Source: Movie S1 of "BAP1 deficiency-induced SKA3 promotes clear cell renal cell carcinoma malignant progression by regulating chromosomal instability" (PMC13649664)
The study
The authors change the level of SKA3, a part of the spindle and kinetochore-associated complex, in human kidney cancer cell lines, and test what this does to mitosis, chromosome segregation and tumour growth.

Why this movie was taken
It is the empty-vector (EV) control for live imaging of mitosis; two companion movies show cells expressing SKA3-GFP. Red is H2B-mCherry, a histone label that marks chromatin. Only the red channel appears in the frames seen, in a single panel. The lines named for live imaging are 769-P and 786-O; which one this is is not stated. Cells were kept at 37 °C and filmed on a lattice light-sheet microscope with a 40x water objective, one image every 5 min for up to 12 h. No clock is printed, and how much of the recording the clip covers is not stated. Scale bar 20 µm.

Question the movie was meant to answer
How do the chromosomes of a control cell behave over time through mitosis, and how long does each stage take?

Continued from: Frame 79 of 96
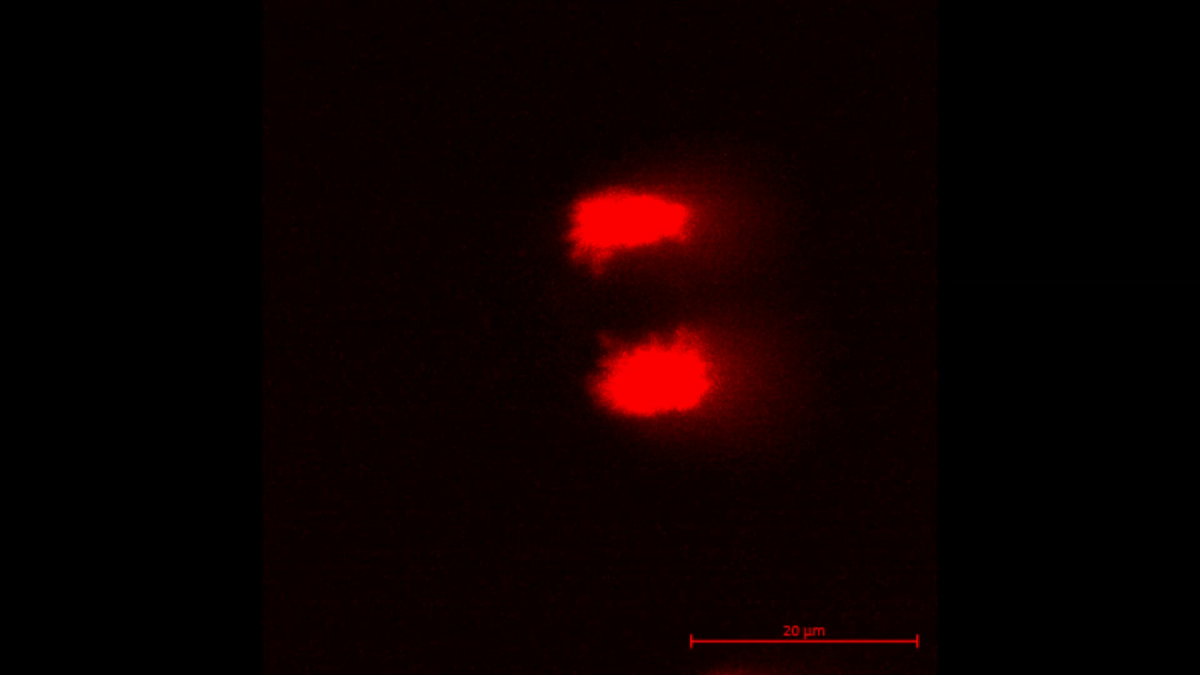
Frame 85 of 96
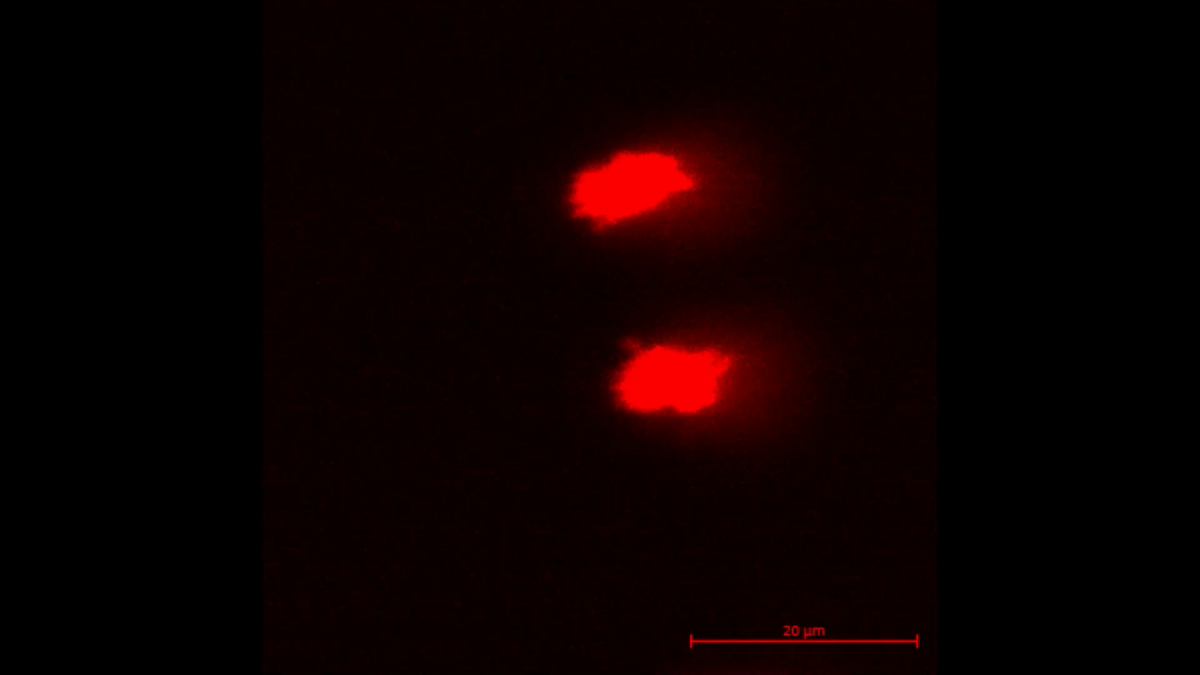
The cell is finishing chromosome segregation and is in late anaphase or early telophase. The two H2B-mCherry masses are now about 17 µm apart centre to centre. That is roughly 3 µm further in one 5 min acquisition, after about 14 µm opened by the previous image, so separation is slowing. Spindle elongation, and perhaps early spreading of the daughters, could account for most of this late movement.

The trailing arms have mostly been drawn in, leaving short stubs on the facing sides and more sharply bounded masses. In other cells, chromosomes cluster tightly at this stage, helped by Ki-67 and barrier-to-autointegration factor, so that one envelope can enclose each set. The slight notch on one set's poleward side could mark the spindle pole.

The sets stay similar in size, with no visible bridge or laggard between them. Their chromatin is still dense and uneven-edged, so nuclear re-formation is not yet evident, and cytokinesis cannot be seen without a membrane label. This is about 55 min after the nuclear boundary was lost.

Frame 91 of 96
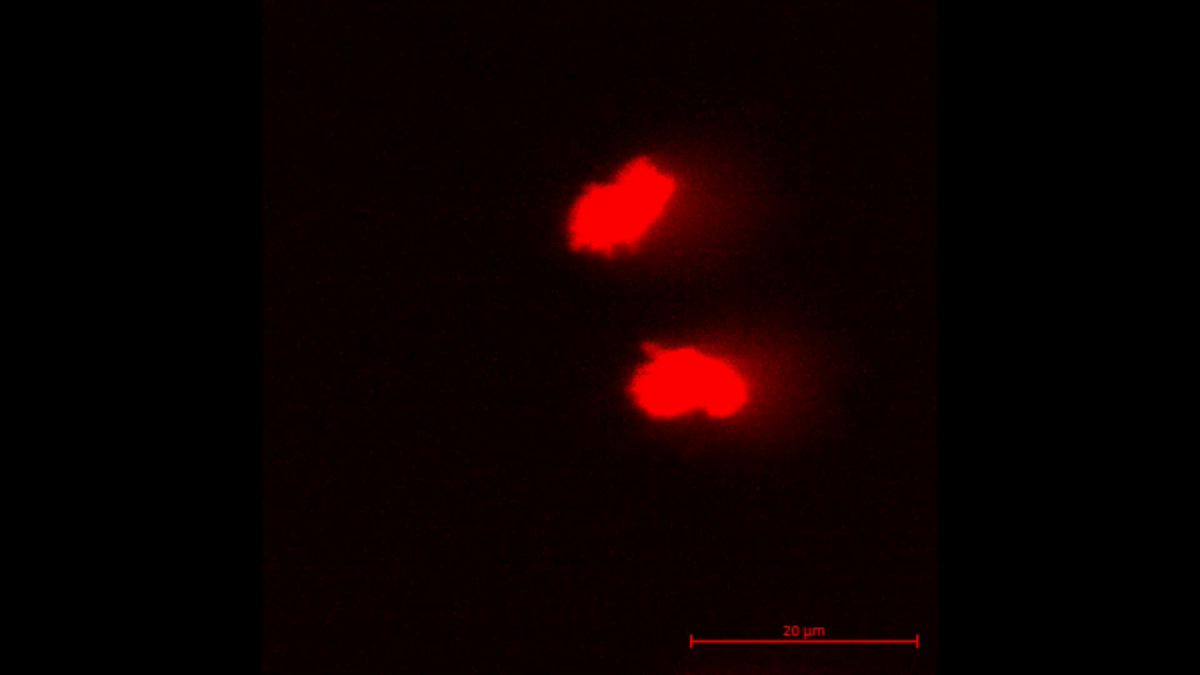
The cell has stopped moving its sister chromatin sets apart and is probably in telophase. The two H2B-mCherry masses are about 16.5 µm apart centre to centre, slightly less than the 17 µm or so of one acquisition earlier, so spindle elongation has probably ended, although tilt could hide a little more.

Both sets are reorienting: the line joining them turns by just under 10°, one mass turns by about 20° and the other by about 10° in the opposite sense, so that the two sets now open away from each other toward one side. The daughters are probably changing shape or pivoting as cytokinesis and respreading proceed, but the furrow is unlabelled.

Each mass now has a notch on its poleward side, the one noted earlier having deepened. In other cells, late chromosome sets curve around the centrosome like this, which strengthens the spindle-pole reading. One flank of that mass is smoother, perhaps as chromosomes merge and an envelope forms.

A small projection, about 1 µm, persists on its facing side, probably a trailing arm; no bridge crosses the gap. Chromatin has not visibly decondensed about 60 min after the nuclear boundary was lost.

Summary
A dividing cell packs its chromosomes, opens its nucleus, attaches each sister kinetochore to an opposite spindle pole, then cuts sister cohesion. From other work, SKA helps kinetochores hold microtubule ends, and the checkpoint delays cutting until attachment is complete.

Here H2B-mCherry shows one control cell doing this once. Each image is held for exactly six frames, so the clip contains 16 images; times assume these are consecutive 5 min acquisitions, with zero at the first image without a nuclear boundary (frame 19). The cell begins in interphase or late G2 (about −15 min), and its chromosomes form distinct strands in prophase by −5 min. They gather in prometaphase at 0, leave two bodies outside the mass at 5 min, form a rough plate by 10 min with one body still clearly off it, and form a compact plate by 15 min. The plate persists while the spindle apparently rocks, turns and, at 45 min, probably tips. Two sister sets are apart at 50 min, about 17 µm apart at 55 min, and stop separating by 60 min, probably in telophase. Spindle, kinetochores, envelope and cytokinesis were inferred or unseen.

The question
The movie answers this partly. The sequence of chromosome behaviour is clear: condensation (frame 13), inward gathering (19), congression (31), a compact plate (37–67), two sets (79) and the end of separation (91).

Visible prophase lasts about 10 min, prometaphase 10–20 min, and the compact plate about 30–35 min. Envelope breakdown to visible anaphase takes about 45–55 min, and separation to probable telophase about 10 min. These durations depend on no acquisitions having been skipped between the images shown. Alignment of the last chromosome is unproven, the disc in frame 75 may hide anaphase onset, and chromatin decondensation was not seen by frame 91. One cell gives no measure of variation and cannot show what SKA3 does.

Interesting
1. The spindle seems to turn and tip before anaphase, then lie in plane again (frames 67–79). This could be dynein-driven orientation, or weak cortical anchoring. Confidence is moderate; a disordered plate, or sister sets just beginning to part and seen obliquely, is possible. Label tubulin and centrosomes, reconstruct the full volume at 1 min intervals, and inhibit dynein or deplete LGN.

2. A small chromatin body stays off the plate after most chromosomes align, then vanishes (frames 31–55). It could be a late-attaching chromosome that prolongs the checkpoint signal, or a fragment lost from focus. Confidence is low. Label centromeres and Mad2 or BubR1, track it in three dimensions, and look for micronuclei in the daughters.

3. Both chromosome sets develop a poleward notch and rotate in opposite senses, by about 20° and 10°, as separation ends (frames 85–91). The sets may be curving around centrosomes while the daughters pivot during cytokinesis. I am fairly sure of the shape, less so of the cause. Add centrosome, lamin and membrane markers, and disturb astral microtubules or actomyosin after anaphase.

